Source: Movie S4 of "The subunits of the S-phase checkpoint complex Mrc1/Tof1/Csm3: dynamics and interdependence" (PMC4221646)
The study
The authors use GFP-tagged strains of Saccharomyces cerevisiae to study where checkpoint proteins are located and when they bind chromatin, and how cells behave during long exposure to hydroxyurea (HU). HU inhibits ribonucleotide reductase, limits nucleotide supply and triggers the S-phase checkpoint. Rad53 is the effector kinase of this checkpoint.

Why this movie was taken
It follows single living cells carrying Rad53-GFP (green) in 100 mM HU; a companion movie shows the same strain without HU. The GFP reports where Rad53 protein is and how much there is, not its phosphorylation or activity. Single panel, no separate DNA or membrane marker. Spinning-disc confocal, 25°C, maximum projections of 11 planes 0.5 µm apart, one time point every 5 min; the printed clock runs from 0 to 955 min. How long cells had been in HU at 0 min is not stated. No scale bar is visible in the frames supplied.

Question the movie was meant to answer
How do individual cells, and the Rad53-GFP signal in them, behave over many hours in the continued presence of HU?

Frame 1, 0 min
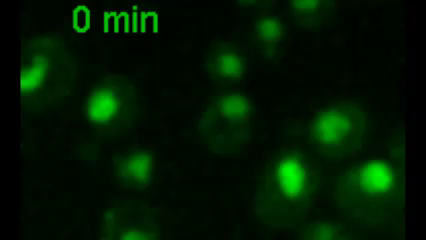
Each budding yeast cell here is facing a shortage of DNA building blocks. HU blocks ribonucleotide reductase, so dNTP pools fall and replication forks slow or stall. From other work, Mec1, helped by Mrc1 at the fork, then activates Rad53, which stabilises forks, holds back late origins, raises dNTP supply by relieving Dun1-controlled repression and inhibition of the reductase, and restrains spindle elongation. At 100 mM, HU usually slows replication rather than blocking it for good, so the movie can test whether single cells stay arrested, adapt or eventually divide, and whether their Rad53 pool changes on the way.

At 0 min the cells hold most of their Rad53 in the nucleus: each clearly visible cell has one compact bright body within a faint cytoplasm, and I see no cell with two well-separated nuclei. The dimmer patches in some cell bodies are probably vacuoles. Nuclear signal differs between cells, perhaps through differences in Rad53 amount, nuclear size or cell-cycle stage. Some nuclei are oval and one is curved, which could mean a nucleus drawn toward a bud neck or pressed by a vacuole; without a membrane or DNA marker I can't tell. Nuclear Rad53 is also normal in unstressed cells, so this pattern alone does not show that the checkpoint is on.

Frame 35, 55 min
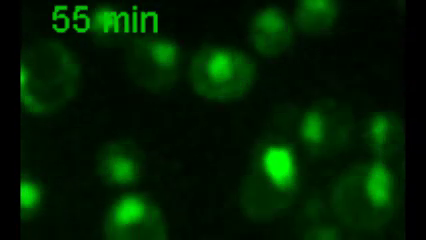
At least two cells now carry their nuclei through the bud neck despite HU. In the large cell at lower right, the nucleus was compact through 40 min. By 45 min faint Rad53-GFP appears in its bud, and from 50 min a thin strand joins a nuclear body in the mother to a smaller one in the bud. At upper left, two unequal bodies joined by a narrow bridge at 45 min are separate at 55 min, consistent with completed nuclear division, although cells shift here and make tracking less certain.

The spindle probably drives this stretching. These cells may have finished S phase before HU could stop them, or replicated slowly and been released from the checkpoint; premature division is also possible. Rad53-GFP fills the nucleoplasm, so it cannot show whether chromosomes separated correctly.

The brightest cell keeps one intense nucleus at the neck-like narrowing of its outline. Just beyond it a very faint nucleus-free body, probably its young bud, enlarges from about 15 to 35 min and then blurs, so this cell seems to have begun a cycle without entering anaphase. Most other cells also retain single Rad53-rich nuclei, so responses are not synchronous.

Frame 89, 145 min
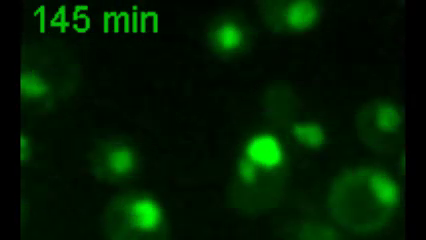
The large cell at lower right finishes nuclear division in HU: the strand through its neck is gone by 65 min, about 20 min after Rad53-GFP first entered the bud, and mother and daughter each hold a separate Rad53-rich nucleus. The two nuclei stay apart and become compact again, as expected after spindle disassembly, though cytokinesis can't be judged here.

Most other cells show no division. The large central cell keeps one nucleus through 115 min, consistent with checkpoint restraint. It and its neighbour are then displaced from view, so their disappearance is not Rad53 loss or death.

The brightest nucleus makes a first, brief approach to its bud. The nucleus-free body above it is distinct again by 65 min, and from 65 to 95 min a faint Rad53-GFP knob, then a strand, occupies the neck between them before withdrawing by 100 min. Cytoplasmic microtubules probably tug a little envelope into the neck while anaphase is restrained. The bud keeps enlarging, as growth commonly continues when S phase stalls. From 115 min this nucleus also gains a dimmer lobe towards the larger cell body, perhaps a nuclear extension or an overlapping nucleus.

In the small cell beside it, Rad53-GFP concentrates at one nuclear end at 80–115 min, then evens out by 145 min. This could be a nuclear tip entering a neck, folding or local accumulation; it does not establish a damage focus.

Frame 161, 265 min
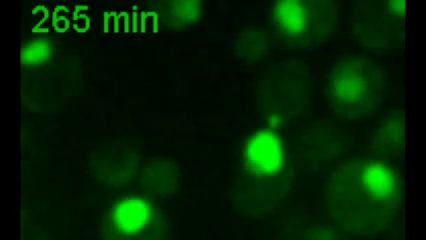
One cell divides its nucleus while its neighbours stay restrained. The small cell beside the brightest nucleus is undivided at 150 min. At 155 min a thin Rad53-GFP strand joins its nucleus to a second Rad53-rich mass in a partner body not visible before, and by 160 min the strand has broken. This fits anaphase, completed within about 10 min, with the bud probably hidden earlier by the pair's tilt. Replication may have been finished, or the checkpoint bypassed.

Elsewhere growth and nuclear division are uncoupled. The bud above the brightest nucleus keeps enlarging without a nucleus of its own, and new small nucleus-free buds appear beside the lower-left cells by about 170 min and near the top cell. Other yeast held in HU also bud normally while replication and mitotic CDK activity are blocked (PMC4558037).

The brightest nucleus changes shape without dividing. Its lobe lengthens and shortens, becomes a thick continuous arm at 245 min, then is withdrawn by 265 min, which favours an extension of one nucleus. From 255 min a Rad53-rich knob again points towards the bud, perhaps pulled by microtubules.

Rad53 levels also diverge. Nuclei at lower left and lower right brighten, suggesting accumulation or compaction. The cell above the lower-left one and the recently divided small cell lose distinct nuclear signal, through Rad53 loss, declining viability or nuclei leaving the imaged depth.

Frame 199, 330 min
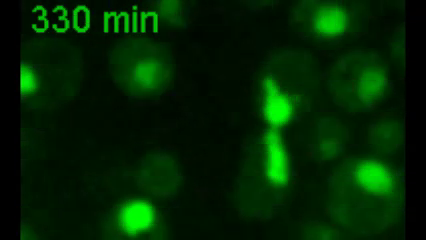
The brightest cell now carries much of its nucleus into its large bud, after more than four hours in which growth ran ahead of nuclear division. The knob at the neck becomes a thin, beaded projection reaching well into the bud by 285 min. The bulk follows between 295 and 305 min, giving two comparable lobes joined through the neck. A narrow bridge still appears to remain at 330 min, while the mother lobe is drawn into a rod and the bud lobe bears a finger, so division looks incomplete.

Microtubules probably pull the leading tip, with spindle elongation then splitting the nuclear mass. Slow completion of replication could have permitted this, but checkpoint adaptation, or stretching without chromosome separation, also fits. Rad53 stays abundant in both lobes, so protein loss is not needed for this passage.

The lower-left and lower-right cells keep undivided nuclei. A faint nuclear spot reappears beside the dividing cell; if it is the same small cell, its earlier loss was probably a depth effect. The budded top cell drifts out of view.

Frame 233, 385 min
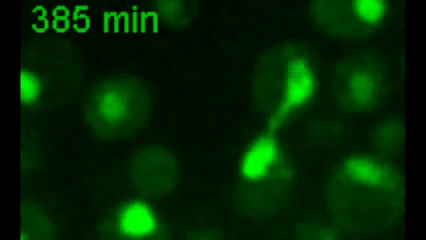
The budded cell with the brightest nucleus now appears to enter true anaphase elongation. Until 365 min its nucleus sits as an hourglass in the bud neck, its lobes repeatedly forking, rounding and flattening without moving apart. Then, by 375 min, the bud lobe moves deep into the bud, and by 385 min only a long, thin Rad53-GFP strand joins the two masses.

The earlier passage at 295–305 min therefore now looks more like nuclear entry into the neck than spindle elongation. Cytoplasmic microtubules probably tugged the restrained nucleus for about an hour, until cohesin cleavage let the spindle lengthen. Late completion of replication or checkpoint adaptation could explain this release. Rad53 remains abundant in both lobes, and chromosome separation remains unproven.

The lower-left nucleus stays single, and the body above it, probably its bud, remains nucleus-free. The lower-right nucleus flattens against the cell edge and dims, perhaps pressed by a vacuole. The small neighbour's faint signal comes and goes, favouring a depth effect over steady Rad53 loss.

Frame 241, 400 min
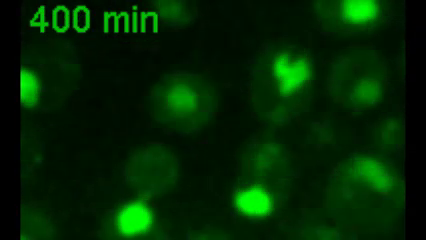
The budded cell finishes the nuclear division it began at about 370–375 min. Its two Rad53-rich masses move to opposite ends of mother and bud by 395 min as the bridge becomes long, thin and beaded, and by 400 min the continuous bridge is gone. This supports true anaphase. Elongation and fission together took about 25–30 min; in the HU-free companion movie a nucleus goes from neck entry to separation in about 10 min, so this mitosis may be somewhat slow. That is still small beside the hours of delay, so HU acted mainly before anaphase rather than on the elongation machinery. Loss of the bridge fits spindle disassembly and nuclear fission. Faint Rad53-GFP patches on either side of the neck are probably bridge remnants. The bud nucleus then becomes forked and the mother's flattens, perhaps as the stretched envelopes recoil. Rad53 remains abundant in both, with the larger share in the mother, but equal chromosome inheritance and cytokinesis are unproven.

The lower-left nucleus now sends a small, faint tip towards the nucleus-free body above it, strengthening the case that this is its bud. The dividing cell made a similar neck-directed projection before nuclear entry, but this nucleus has not crossed.

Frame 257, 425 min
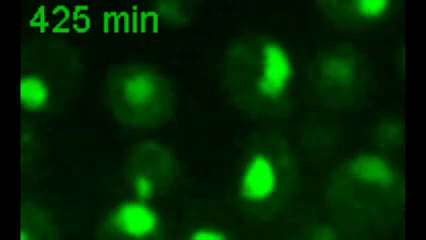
The lower-left cell is beginning to push its nucleus into its bud. The faint tip seen at 400 min becomes a distinct Rad53-rich knob at the neck by 405–410 min, swells, and by 425 min lies inside the base of the bud, joined to the mother nucleus by a narrow waist. Most of the nucleus stays in the mother, and the two parts have not moved apart as in anaphase. This resembles the neck entry of the other budded cell, so cytoplasmic microtubules are probably pulling a still-restrained nucleus. The knob may hold nucleoplasm with little DNA.

In the cell that divided, the faint bridge remnants fade, consistent with resorption. The mother nucleus rounds and returns from the far end of the cell, as expected once the spindle stops pushing. The bud nucleus loses its fork but stays elongated, perhaps squeezed by a vacuole. Both keep strong Rad53 signal. The two bodies shift slightly apart, hinting at cell separation without proving cytokinesis.

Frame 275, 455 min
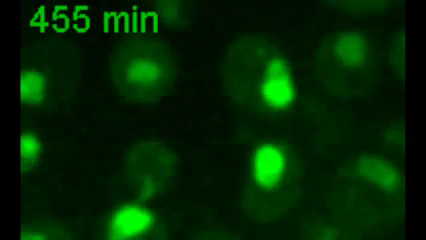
The lower-left cell still can't get the bulk of its nucleus into the bud. The Rad53-rich knob at the neck stretches into a slender finger by 435 min, shortens and re-extends to 450 min, then is thinner and dimmer at 455 min. Most Rad53 stays in the mother nucleus, so microtubules probably keep tugging the envelope while anaphase remains restrained; this weakens the 425 min reading that passage was progressing.

In the divided cell, both nuclei approach the former neck from about 440 min. With the spindle gone, astral microtubules may be re-orienting them towards a next bud site, which in haploids is often beside the old neck. Neither makes a clear bud or redivides. The bud nucleus condenses into a bright body with a dimmer lobe, perhaps a thinner fold or nucleolar region.

At the left edge, a second Rad53-rich nucleus brightens as the one above it dims: possible division, but drift into view fits too. The small neighbour has faded to a dim body without a distinct nucleus, while its partner from the 155 min division keeps a clear nuclear spot. Their shared birth therefore did not give them the same visible Rad53 signal, though a difference in depth could explain that.

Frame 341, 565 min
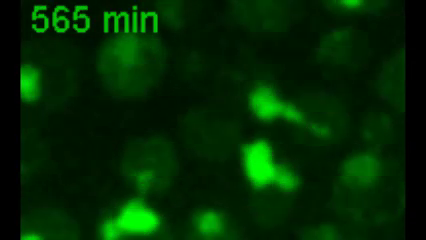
The two cells born from the earlier division have probably both started another cycle in HU. From about 465–470 min, 65–70 min after the bridge was lost, two nucleus-free bodies appear beside the old neck and enlarge, most likely one bud from each. This supports the 455 min reading of nuclei moving towards new bud sites, and implies that the cells left mitosis and passed Start.

The upper cell's nucleus sends a tiny tip towards the right-hand body at 515–520 min, a longer one by 545–550 min, and by 565 min a long, beaded Rad53-rich projection. As before, microtubules are probably pulling the envelope; most of the nucleus remains behind, so this isn't yet division. The lower nucleus grows a dimmer side lobe from about 490 min, not aimed at the other bud. The lower-left nucleus still probes its bud without crossing, consistent with prolonged restraint.

Nuclear Rad53 is meanwhile falling in two cells that aren't dividing. In the upper-left cell it becomes diffuse while the cell body brightens, suggesting leakage, impaired import or declining viability. The lower-right nucleus, which has stayed in place, has dropped to about a third of its peak above background at 300 min. Some other nuclei stay bright, which argues against general bleaching; sinking or defocus could contribute. The second left-edge nucleus is gone by 480 min, favouring drift over division.

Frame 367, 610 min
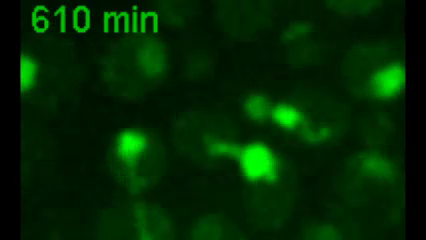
The lower-left cell finally enters anaphase, about 200 min after its nucleus first probed the bud. The probe stays thin until 585 min, swells inside the bud at 595 min, and by 600 min a large Rad53-rich mass has crossed. By 610 min this mass lies at the bud's far end, trailing a faint strand that is interrupted near the neck, while the mother nucleus has moved out of view. As in the first division, long restraint gives way to rapid elongation, probably after the spindle is released; whether replication finished or the checkpoint adapted remains unknown.

The two earlier daughters are at the probing stage. The lower one sends a tip from 585 min into the left-hand body, supporting this as its bud. In the upper one, much of the Rad53 signal shifts to the neck by 610 min, but its lobes don't separate.

The upper-left cell shows a small oval nuclear patch again, but at only about 40% of its 500 min brightness. Its nucleus therefore has not simply vanished, yet its Rad53 signal has not recovered either, so lasting loss, declining viability or sinking in depth all remain possible.

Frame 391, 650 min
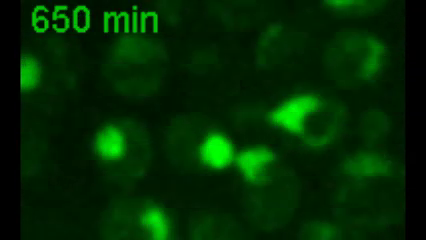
The lower-left cell completes its nuclear division: the strand through the neck fades by about 625–630 min, and its mother's Rad53-rich nucleus returns to view, leaving one compact nucleus in each body. As in the first division, release is followed by fission within about half an hour.

The two earlier daughters move their nuclei without clearly dividing them. In the upper one, the nucleus thins through the neck at 615–620 min, then nearly all the visible Rad53 signal gathers in the bud by 635 min and curves round what is probably a vacuole. In other yeast arrested before anaphase, cytoplasmic microtubules pull undivided chromatin back and forth through the neck (PMC5365125), so whole-nucleus transit is possible. But the mother's own cell body has also faded from view, so a mother lobe could lie out of focus and division cannot be excluded. In the lower one, the beaded probe gives way to a large lobe just inside the bud by 630 min. This lobe becomes the brighter one by 650 min but stays beside the neck, fitting restrained neck entry rather than anaphase.

The upper-left cell no longer shows a compact nucleus from about 625 min, only diffuse, patchy Rad53-GFP.

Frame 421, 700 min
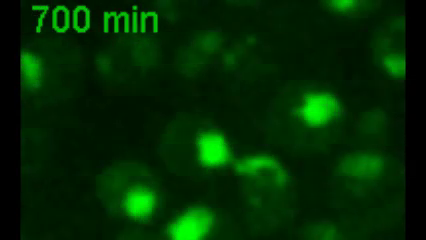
The two earlier daughters keep moving their nuclei around the bud neck without a clear anaphase. In the upper one, the nucleus that had entered the bud fades almost completely at 660 min, reappears as a small body at the neck side of the cell at 665–675 min, returns by 690 min and is compact and Rad53-rich again by 700 min. Its integrated signal is then about nine-tenths of that at 650 min, which favours one undivided nucleus that briefly changed depth over a division that would have split it; Rad53 resynthesis would hardly be so fast. Its mother lies out of view, so an unseen partner nucleus can't be ruled out.

The lower daughter's nucleus remains an hourglass. Rad53 signal shifts between its lobes, and the mother lobe becomes a ring at 685–690 min and a thin arc by 700 min, probably wrapped around a vacuole, as nuclei do in other mitotically delayed yeast (PMC9375157). The brighter bud lobe stays beside the neck, so restrained entry still fits better than spindle elongation.

The more recently divided lower-left pair keep single nuclei. A faint nucleus-free body appears beside the upper one from 675 min and enlarges to 695 min, possibly a new bud, but both cells shift by 700 min, making this uncertain.

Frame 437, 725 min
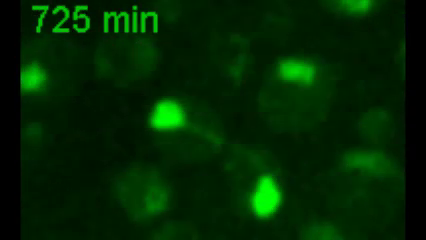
The lower of the two earlier daughters breaks out of its long restraint and goes through anaphase, the second nuclear division seen in this lineage, about 325 min after the first. Its hourglass nucleus still straddles the neck at 705 min, but by 710 min the bud lobe becomes a rod. By 715 min two compact Rad53-rich masses are joined by a bridge, and by 725 min they lie far apart with only a faint, interrupted strand between them. The spindle probably drives this, also drawing nuclear contents back into the mother, whose thin ring becomes a bright mass within 5 min. Elongation is again quick after roughly two hours of neck probing, so HU seems to delay each cycle before anaphase rather than arrest it permanently. Equal chromosome inheritance remains unproven.

The upper daughter's single nucleus flattens near the cell edge without dividing. In the lower-left pair, one nucleus leaves view as the other fades to a faint ring from 720 min, probably through shared movement or depth change, though Rad53 redistribution is possible.

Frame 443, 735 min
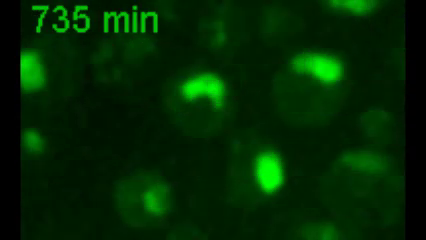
The lower of the two earlier daughters completes its nuclear division. The Rad53-GFP strand still visible at 725 min is barely detectable at 730 min and gone by 735 min, about 25 min after its bud lobe began to elongate. That is close to the lineage's first division. It is longer than the roughly 10 min seen in the HU-free companion movie, but short beside the pre-anaphase delay of hours, so spindle elongation and disassembly again look far less affected by HU than the wait before them. The mother's nucleus moves back from the far end of its cell and rounds up, as expected when the spindle stops pushing. The bud nucleus spreads into a crescent with a short tail, probably moulded around a vacuole. Both keep abundant Rad53, but cytokinesis and equal chromosome inheritance remain unproven.

The upper daughter's nucleus stretches along its cell edge without dividing. In the remaining lower-left cell, the faint ring fills into a compact nuclear patch, favouring a depth or shape change over lasting Rad53 redistribution.

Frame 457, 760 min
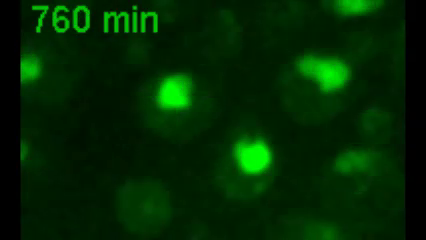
The newly divided pair settles into interphase-like nuclear shapes, with no further division. The bud nucleus draws in its tail, and its crescent contracts into one compact, Rad53-rich body by 755 min, so the crescent was probably a temporary moulding round a vacuole or a relaxing envelope after spindle disassembly. The mother nucleus also rounds up and moves towards the side facing its former bud. It has two short points at 760 min, but one frame can't show whether microtubules have begun pulling on it. The two bodies move slightly apart, hinting at separation without proving cytokinesis.

The upper daughter's nucleus pinches into two unequal lobes at 745 min, then becomes continuous again, so this was reshaping rather than division.

In the remaining lower-left cell, the Rad53 patch breaks into a ring-like form and fades into a nearly even cell signal by 760 min. Leakage, reduced import or declining viability is possible, but its recovery at 735 min makes a depth change equally plausible. The upper-left cell is a different case: it has shown no compact nucleus for more than two hours, which fits lasting Rad53 loss or a cell that has left the focal depth.

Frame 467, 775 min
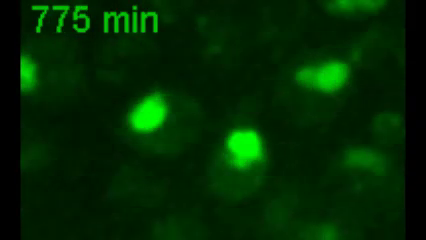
The recently divided pair stays in the quiet interval after mitosis: each cell keeps one compact, Rad53-rich nucleus, with no sustained probe or new division. The mother nucleus loses its two short points by 765 min, becomes a smooth oval, then at 775 min gains a dimmer lobe facing its own cell body. The points noted at 760 min were therefore brief reshaping, not the start of neck probing. The former bud's nucleus ends at the side of its cell facing away from the mother, either by moving around a vacuole or because the cell rolled. A very faint area above the mother nucleus could be a new bud, but it is too weak to call.

The upper daughter's nucleus stays continuous, with a dimmer lobe that lengthens and shortens. A faint body has come into view on its far side, and at 775 min a short, faint Rad53-GFP tip points from the nucleus towards it, the first sign of renewed neck probing in this cell.

The lower-left cell fades abruptly at 765 min, leaving only a very faint body near the same place. This favours a shift in depth over Rad53 loss and leaves its viability untestable.

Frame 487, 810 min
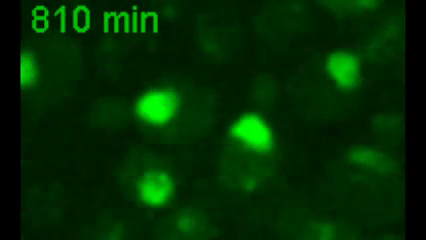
The recently divided pair is probably entering another cycle in HU. By 785–790 min a nucleus-free body stands above the mother nucleus and a fainter one begins beside the former bud's nucleus, and both are distinct by 810 min. If these are buds, they emerge roughly 50–55 min after nuclear division, close to the 65–70 min of the previous cycle, so HU again seems to spare Start and budding. The mother nucleus tapers towards its new body at 785–790 min, then flattens beside it without crossing.

The upper daughter's single nucleus is now clearly probing. Its thin, beaded Rad53-GFP projection is long by 785 min, weakens at 790 min, returns at 795–805 min and fades by 810 min. Microtubules are probably pulling the envelope towards a neck. The target lies on the side away from the neck this nucleus passed at about 635 min. A cell must normally leave mitosis before budding again, so a new bud here would imply an earlier division hidden out of focus; a rolled pair, with the old partner returning to view, is the alternative.

At lower left, a Rad53-rich nucleus returns from 785 min where the faint body lay, but fluctuates strongly. If it is the same cell, lasting Rad53 loss is unlikely.

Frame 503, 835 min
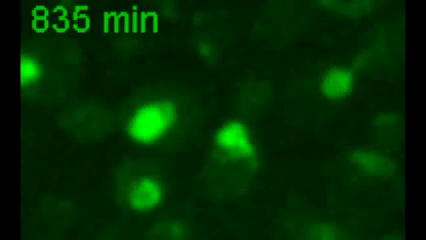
The recently divided pair keeps growing in HU while its nuclei stay undivided. The nucleus-free body beside the former bud's nucleus enlarges clearly and the one above the mother nucleus slightly, supporting both as buds, but neither nucleus crosses. This again fits budding continuing while S-phase restraint delays anaphase.

The upper daughter's probing intensifies without becoming division. Its Rad53-GFP strand brightens by 815 min, and at 815 and 825 min the nucleus tapers towards it, as if microtubules were pulling more of the envelope along. By 835 min the strand has faded and the nucleus is round, smaller and dimmer, through relaxation or a depth change.

A small Rad53-GFP spot stays at the far end of the mother cell until 830 min. It disappears by 835 min, as the nucleus sends a tail along that cell's edge. The spot may have been the tip of a thin nuclear extension, but a separate fragment or protein cluster is possible.

The lower-left nucleus stays distinct, with a changing dark indentation, perhaps the nucleolus or a vacuole, further arguing against lasting Rad53 loss if this is the displaced cell.

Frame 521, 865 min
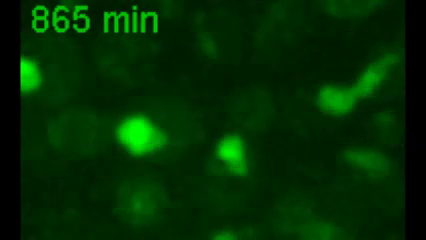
The upper daughter, about 465 min after its birth, is at last moving a substantial part of its nucleus through what is probably its bud neck. The faint strand left at 835 min becomes a distinct Rad53-rich arm at 840 min, lengthens to 855 min, then thickens, so that by 865 min a rod and a rounded mass are joined at a narrow waist. The 835 min fading was therefore a pause in probing, not its end. Microtubules probably pull the envelope first and nuclear contents follow. This slow filling could be neck entry or the start of anaphase; wide separation would favour anaphase.

The recently divided pair stays undivided. The former bud's nucleus sits near its new bud, its dimmer lobe facing away. The mother nucleus dims and looks fragmented at 845 min but is compact and bright again by 855 min, too quick for Rad53 loss and resynthesis.

The lower-left nucleus becomes a crescent, then nearly fades; after its earlier recoveries, depth change remains as plausible as Rad53 loss.

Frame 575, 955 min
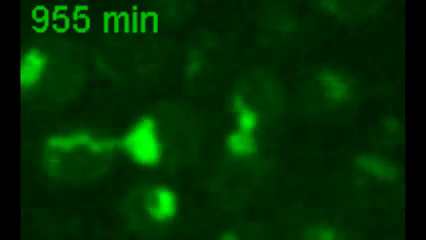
The upper daughter's nucleus finally goes through anaphase. Its two lobes are joined at a narrow waist at 880 min and lie far apart on a thin strand by 890–895 min. Both then drop out of view at 900–905 min, and one nucleus without a strand returns at 910 min, so fission is likely but not seen directly. If no earlier division was hidden out of focus, this comes about 490 min after birth and some 160 min after its sister divided.

Both cells of the recently divided pair now probe their new buds. The former bud's nucleus sends out a knob by 880 min, which becomes a beaded Rad53-GFP strand spanning the bud by 925 min. The mother nucleus follows from 895 min, almost vanishes at 920–930 min, probably by a change in depth, and is an hourglass with a finger by 955 min. Most of the brighter nucleus remains behind, consistent with microtubules pulling a restrained nucleus.

The lower-left nucleus becomes bright again, further weakening Rad53 loss there. The lower-right nucleus instead ends at about a quarter of its 300 min signal, still undivided. Over 955 min, HU mainly lengthens the pre-anaphase delay, and Rad53 stays abundant in the dividing lineage but not in every cell; checkpoint activity and chromosome inheritance remain untested.

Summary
In HU, shortage of dNTPs slows replication. From other work, Rad53 stabilises forks and helps restrain anaphase while budding continues. At 0 min, cells hold most Rad53-GFP in single nuclei. Two cells divide their nuclei by about 55–65 min and a third at 155–160 min, perhaps because they had already passed most of S phase. The brightest cell instead grows a large nucleus-free bud from about 15 min, probes its neck briefly at 65–95 min and again from 255 min, and enters anaphase only at about 370–375 min, finishing by 400 min. Both daughters apparently rebud from 465–470 min. The lower-left cell, budded at about 170 min, divides at about 595–630 min. One daughter divides at about 710–735 min; the other's nucleus does so at about 880–910 min, unless it also divided unseen earlier. By 955 min, the newest pair is probing its buds. Microtubules probably pull restrained nuclei towards the neck, and the spindle then separates them within about 10–30 min once released. HU therefore seems to lengthen mainly the pre-anaphase interval.

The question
The movie answers this partly. Individual cells keep growing and some divide repeatedly but asynchronously in HU: anaphase strands at 155, 385, 610 and 715 min, and renewed probing at 955 min. In the HU-free companion movie, one mother enters anaphase 45–50 min after budding and divides about every 125 min. Here, budding to anaphase takes about 350 min in the brightest cell, 430 min at lower left and 245 min in one daughter. Rad53-GFP stays nuclear and abundant through these divisions, so visible Rad53 loss is not required for release. Its behaviour differs between cells. Several nuclei faded and recovered, probably by depth changes, but the undivided lower-right nucleus fell to about a quarter of its 300 min signal and the upper-left cell lost its compact nucleus by about 625 min; neither recovered. Saturated bright nuclei and drifting cells limit comparisons, and the sample is small. Checkpoint activity, completion of replication, viability and faithful chromosome inheritance remain untested, so recovery and checkpoint adaptation can't be separated.

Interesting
Long-restrained nuclei send thin, often beaded Rad53-GFP extensions into buds (lower-left cell, 400–585 min; left cell, 955 min), then straddle the neck for an hour or more. I am confident of the extensions, but less so that microtubules pull mainly envelope and nucleoplasm. In other work, nuclei span the neck and chromatin shuttles through it in metaphase-like arrest, by contrast with HU arrest (PMC5365125). Some of these cells may therefore have moved beyond a simple S-phase arrest. Labelled tubulin, nuclear pores, histone and a replication marker, with dynein deletion or brief nocodazole, could test this.

One daughter's visible Rad53 signal gathers almost entirely in its bud at 635–650 min, and a similar total is there at 700 min. This could be transit of an undivided nucleus, which would risk an anucleate mother. Confidence is low to moderate, because the mother's body was out of view and the nucleus later probed away from the old neck, as a separated cell with a new bud would. Full z-stacks with histone, spindle-pole and septin markers would tell.

If no division was missed, the two cells born at 400 min enter anaphase about 160 min apart. The cause is unknown; the earlier one is the mother, which kept the larger share of Rad53-GFP, but size, replication progress or checkpoint signalling are also candidates. Many sister pairs should be tracked with a replication marker, a Rad53 activity reporter and securin (Pds1).

